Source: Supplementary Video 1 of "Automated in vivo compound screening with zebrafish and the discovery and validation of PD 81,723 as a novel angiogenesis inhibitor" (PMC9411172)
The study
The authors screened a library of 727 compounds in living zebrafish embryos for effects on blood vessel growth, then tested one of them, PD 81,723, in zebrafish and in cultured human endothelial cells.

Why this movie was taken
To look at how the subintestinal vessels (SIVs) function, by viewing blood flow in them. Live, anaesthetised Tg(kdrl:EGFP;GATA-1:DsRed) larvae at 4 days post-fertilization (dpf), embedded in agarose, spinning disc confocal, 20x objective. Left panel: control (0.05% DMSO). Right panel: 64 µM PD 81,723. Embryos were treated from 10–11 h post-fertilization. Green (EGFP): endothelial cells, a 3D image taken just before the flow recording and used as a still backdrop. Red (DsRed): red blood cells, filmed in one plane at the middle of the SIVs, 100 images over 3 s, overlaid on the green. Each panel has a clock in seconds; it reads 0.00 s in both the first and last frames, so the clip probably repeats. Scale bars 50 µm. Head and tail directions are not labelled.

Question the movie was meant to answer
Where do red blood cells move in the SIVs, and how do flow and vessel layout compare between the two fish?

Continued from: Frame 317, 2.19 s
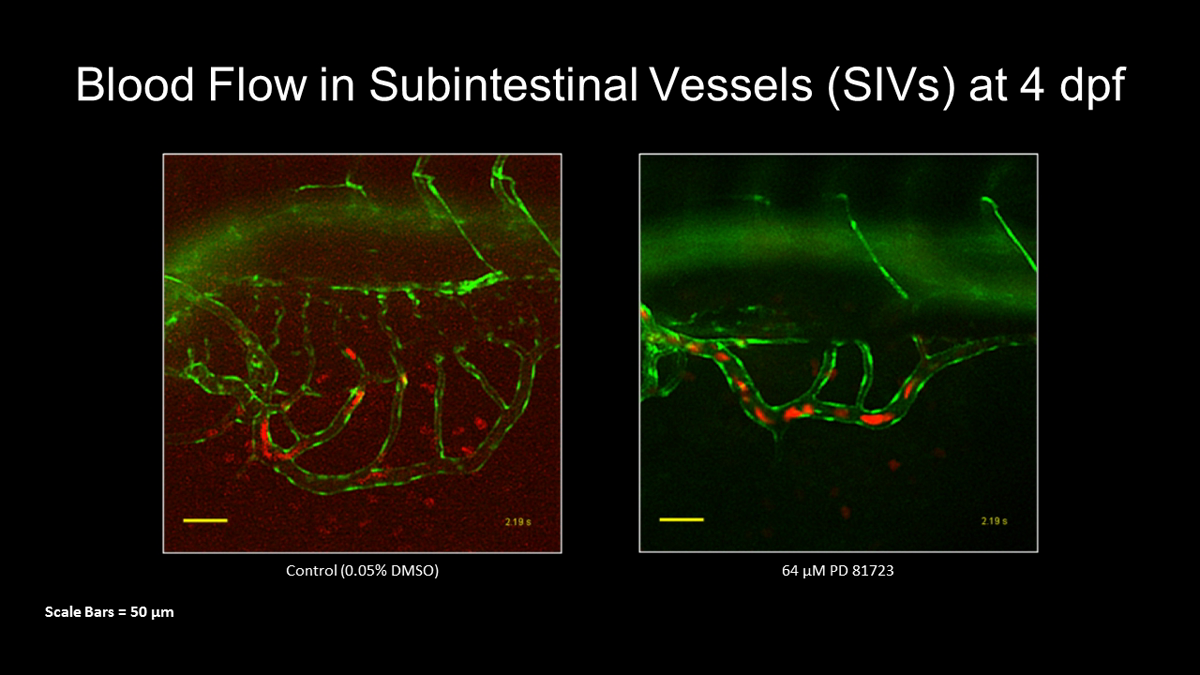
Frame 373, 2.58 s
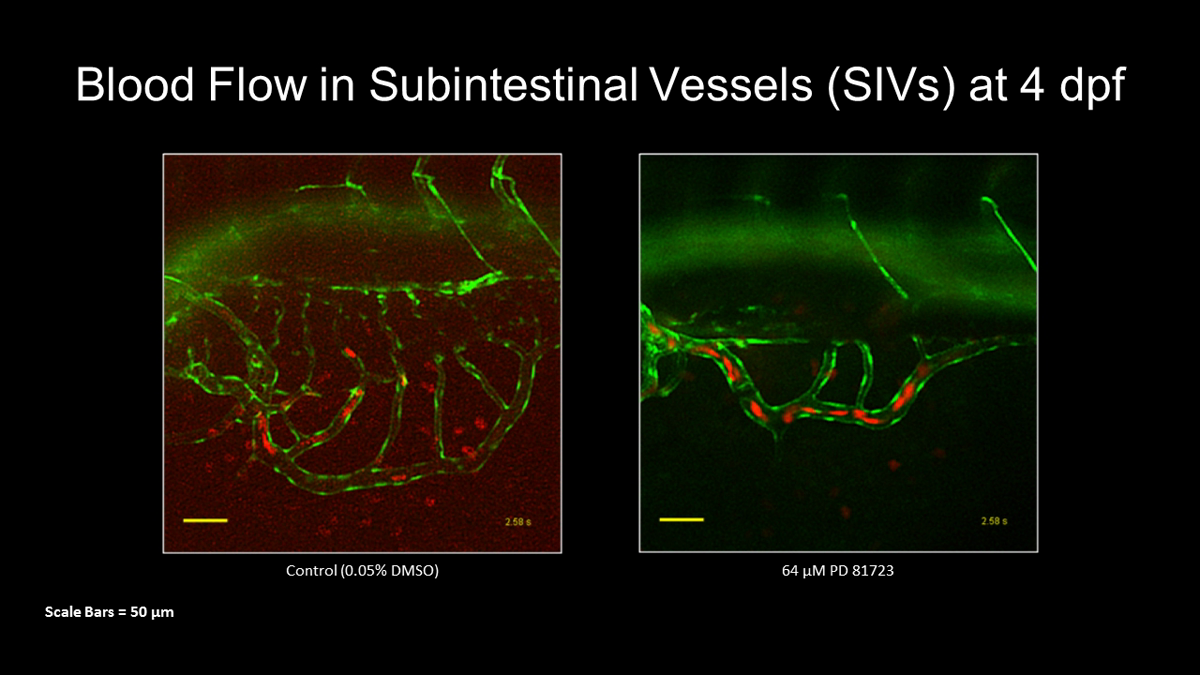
Blood from both control feeders is clearing the convergence in batches. The crowded file moves up the drainage limb within about 0.2 s, leaving its foot sparse before new cells arrive, and signal farther along the large vessel shows outflow continuing. The cross-branch erythrocyte nearly pauses, then descends at roughly 0.5 mm/s, while another cell takes its place below the side link. The ventral vessel's cell passes the lowest point at about 0.4 mm/s, with a newcomer behind.

The erythrocyte in the thin upper branch has now stayed nearly fixed for almost 0.8 s, through about two fast and slow phases. This favours lodging over my earlier idea of competition from the link, though a lasting pressure balance remains possible.

The treated arcade's base slows from about 0.47 to 0.35 mm/s, then recovers to nearly 0.5 mm/s with the next pulse, as a fresh train of elongated cells enters from the far limb. The short cross-branch beside that limb now delivers: at least two slow erythrocytes emerge at its foot, at about 0.03–0.05 mm/s, and are swept into the train. It is therefore a second weakly perfused branch, while the two middle cross-branches add no clear erythrocytes. Cells still leave through the drainage limb and the small loop.

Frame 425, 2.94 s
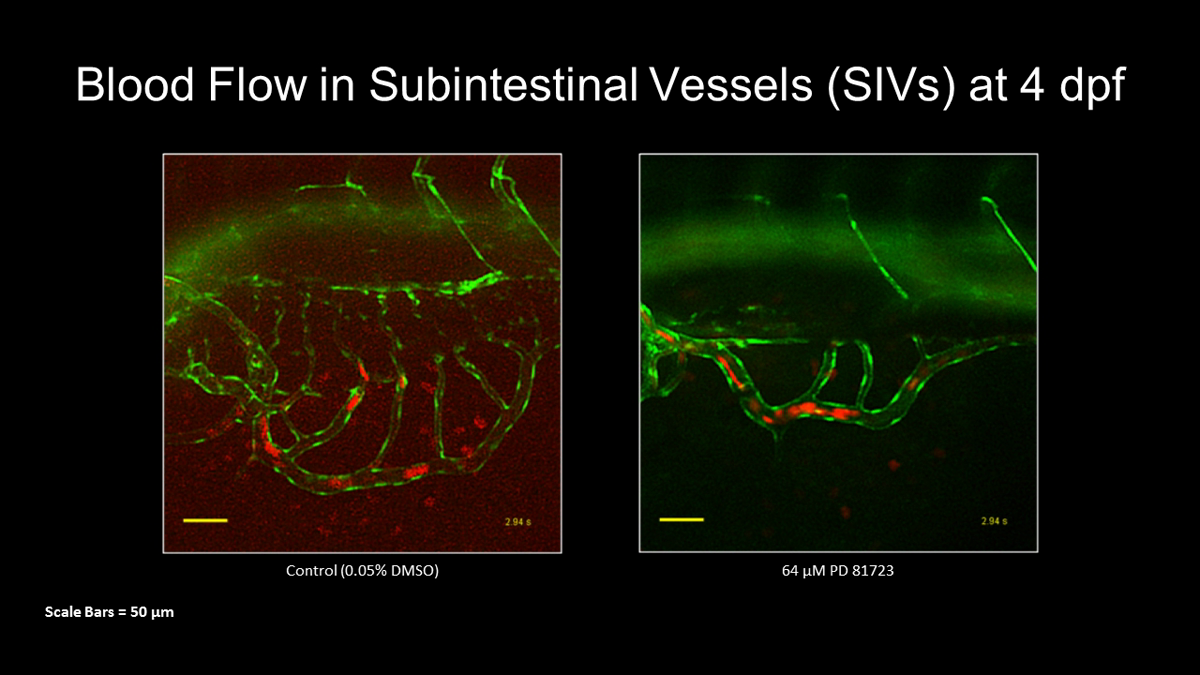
The control's stalled feeder reopens: the erythrocyte in its thin upper branch holds still until about 2.88 s, then moves roughly 25–30 µm toward the cross-branch, at around 0.4–0.5 mm/s. After about 1.1 s of arrest, this shows that the block was reversible. It fits a lodged cell breaking free, but also a brief tilt in a balanced pressure difference. Ventral-vessel and cross-branch cells quicken in the same step, so a heartbeat may have supplied the push, although earlier beats passed without freeing the cell. Those ventral cells otherwise average about 0.4–0.5 mm/s. A second erythrocyte also runs down the short neighbouring branch into the drainage limb at about 0.3 mm/s, and cross-branch cells refill the limb's foot.

In the treated larva, the dense train passes the far bend and crosses the arcade's base at about 0.4–0.45 mm/s. Its two largest signals stay about 45 µm apart, so the clump now travels intact. Behind it the far limb holds only faint, sparse signal, confirming uneven cell supply. Cells ahead still leave through the drainage limb, and others climb the small loop into the outflow, while the middle cross-branches deliver no clear erythrocytes.

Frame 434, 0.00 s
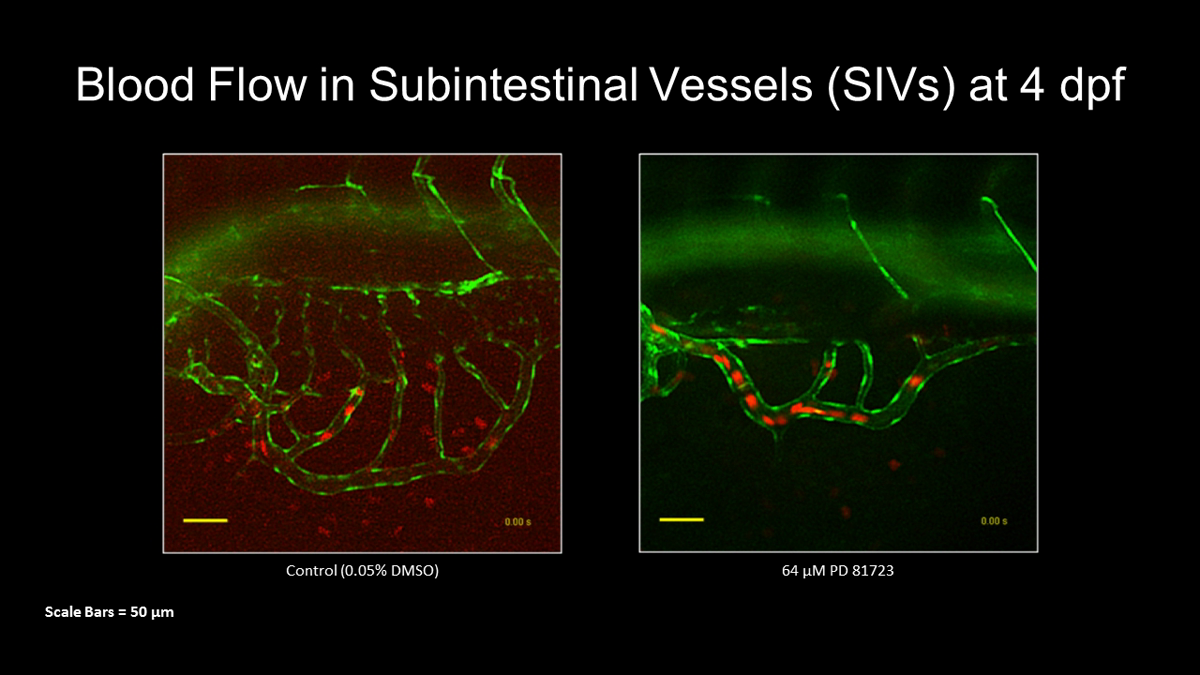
The last recorded step, to 2.97 s, shows the control's reopened feeder still delivering. Its once-stalled erythrocyte advances about 10 µm to the side-link junction (roughly 0.3 mm/s), while ventral-vessel cells travel at about 0.4–0.7 mm/s and the cross-branch cell at about 0.4 mm/s. Continued movement supports a reversible block, but does not separate a freed cell from a shifted pressure balance. The treated arcade's train also advances toward the drainage limb.

The clock then resets, so the emptied control ventral vessel and the erythrocyte back in the treated cross-branch are the opening state replayed, not flow stopping or a new delivery. That branch therefore delivered only one clear red cell in 3 s, and the short branch beside the far limb about two. Overall, both networks are open and drain the same way, with median speeds near 0.5 mm/s in the control collector and 0.3–0.4 mm/s in the treated arcade. The control shares red cells among several feeders near its drainage end, whereas the treated larva carries most in one shallow arcade plus a small loop. Neither fish shows moving red cells in every branch: two control cross-branches far from the drainage limb deliver none. The reduced layout probably reflects less vessel growth rather than failed perfusion, but one fish per condition cannot establish that.

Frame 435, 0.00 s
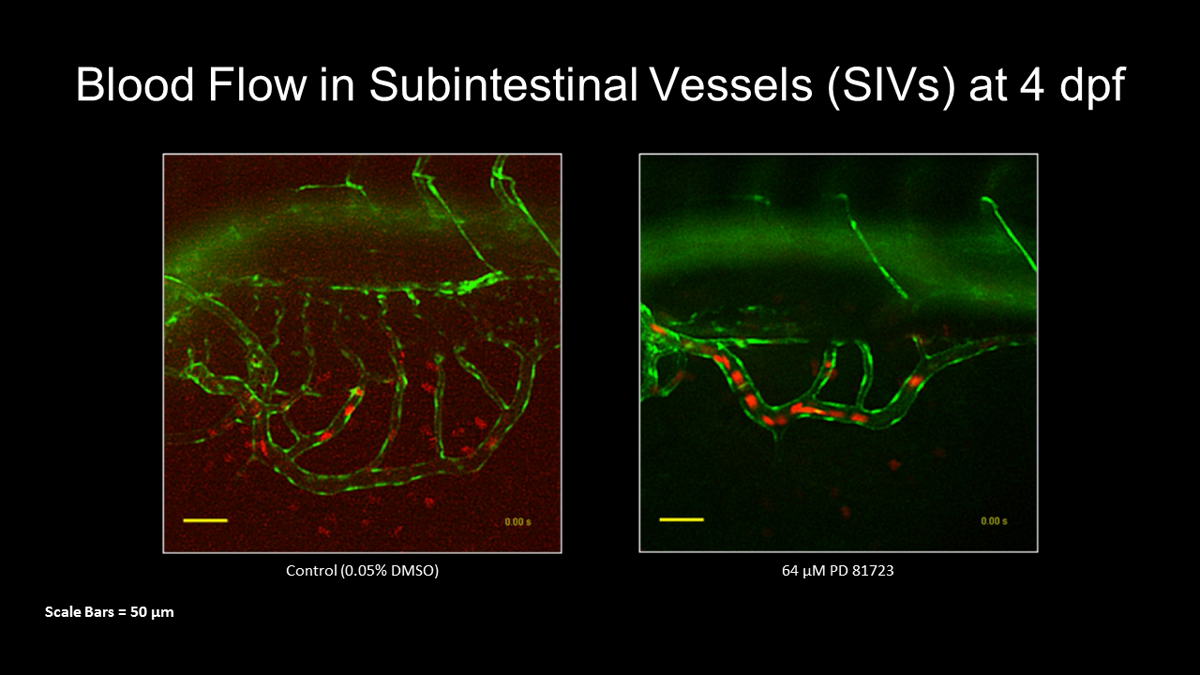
Neither basket changes over this interval: every erythrocyte holds the same position in both fish and the clock stays at 0.00 s, so this is the opening state held still rather than blood stopping. It adds no new evidence about flow, and the cell still sitting in the treated cross-branch is the one already followed into the arcade.

The conclusion that the treated larva sends most of its red cells through one arcade needs a limit: erythrocytes were filmed in a single plane but the endothelium is a 3D image, so cells in branches above or below that plane could have been missed, in either fish. The same limit applies to the control branches that seemed empty. The shallower, less branched treated plexus is the firmer difference. Continued through-flow in its main channel shows that the smaller network is functional, while its total blood delivery remains unmeasured.

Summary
The subintestinal basket is a low-pressure exchange network: cross-branches feed a ventral collecting vessel which, in other zebrafish work, drains through the hepatic portal vein (PMC13723401) carrying absorbed yolk nutrients. Here, erythrocytes in both fish move one way into a drainage limb, probably toward the head, mostly at 0.25–0.7 mm/s. Control cells in two separate tubes speed up and slow together about 2.9 times a second, so the heartbeat probably drives the pulses; the treated arcade pulses less deeply, about 2.4 times a second. In the control, red cells descend a cross-branch and run along the ventral vessel, converging at the drainage limb; the cross-branch empties by 1.56 s and refills from an upper branch and a side link. One upper-branch cell stalls from about 1.8 to 2.88 s, then moves on. In the treated larva, trains of erythrocytes pass through one shallow arcade and single cells round a small loop at its drainage end, while a cross-branch cell creeps down and joins the arcade by about 1.4 s. The final 0.00 s frame replays the opening state.

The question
Partly answered. The 0.00 s frame shows layout: the control has a deep, many-branched basket, whereas the treated larva has a shallow arcade under half that depth, with about three clear cross-branches. The 1.17, 1.86 and 2.58 s frames show red cells in several control routes near the drainage end, but mostly in the main arcade and loop of the treated fish; two of its cross-branches deliver only one to two slow cells each, and a third none. Control cross-branches far from the drainage limb also deliver none, so empty branches are not peculiar to the drug. Drainage direction is the same, with median speeds near 0.5 mm/s in the control collector and 0.3–0.4 mm/s in the treated arcade. The smaller network is therefore perfused. A1 receptor activation slows the heart in other systems (PMC10331460), which would fit the slower pulse, but so would ordinary variation between fish. Single-plane filming may miss cells, total blood delivery was not measured, and one fish per condition cannot establish a drug effect or its mechanism.

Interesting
First, the control feeder's one-second arrest and release spans several heartbeats, which suggests reversible plugging or a balanced pressure difference. Red cells briefly block the finest vessels of the zebrafish trunk (PMC5747476). I am confident of the arrest but unsure of the cause. Fast volumetric imaging of lumen and cells, with plasma tracers, would show whether plasma still passes the stalled cell.

Second, both fish have nearly stagnant branches: the treated cross-branch cell starts at about 0.015 mm/s, and cells in one control cross-branch drift at 0.01–0.02 mm/s throughout. Flow falls and stops before branches are pruned in this plexus (PMC4401649), so these may be candidates, but that is a guess. Following such branches for a day, with flow and endothelial nuclei tracked, would test it, as would slowing the heart.

Third, treated erythrocytes travel in trains with sparse gaps between them, and cells close up as they pass from the faster base (about 0.4 mm/s) into the slower drainage limb (about 0.3 mm/s). Clumping could reflect uneven splitting upstream as well as this slowing; I am moderately confident of the pattern, but not that it is drug-related. Longer recordings in many fish, with heartbeat and haematocrit measured, would separate these.

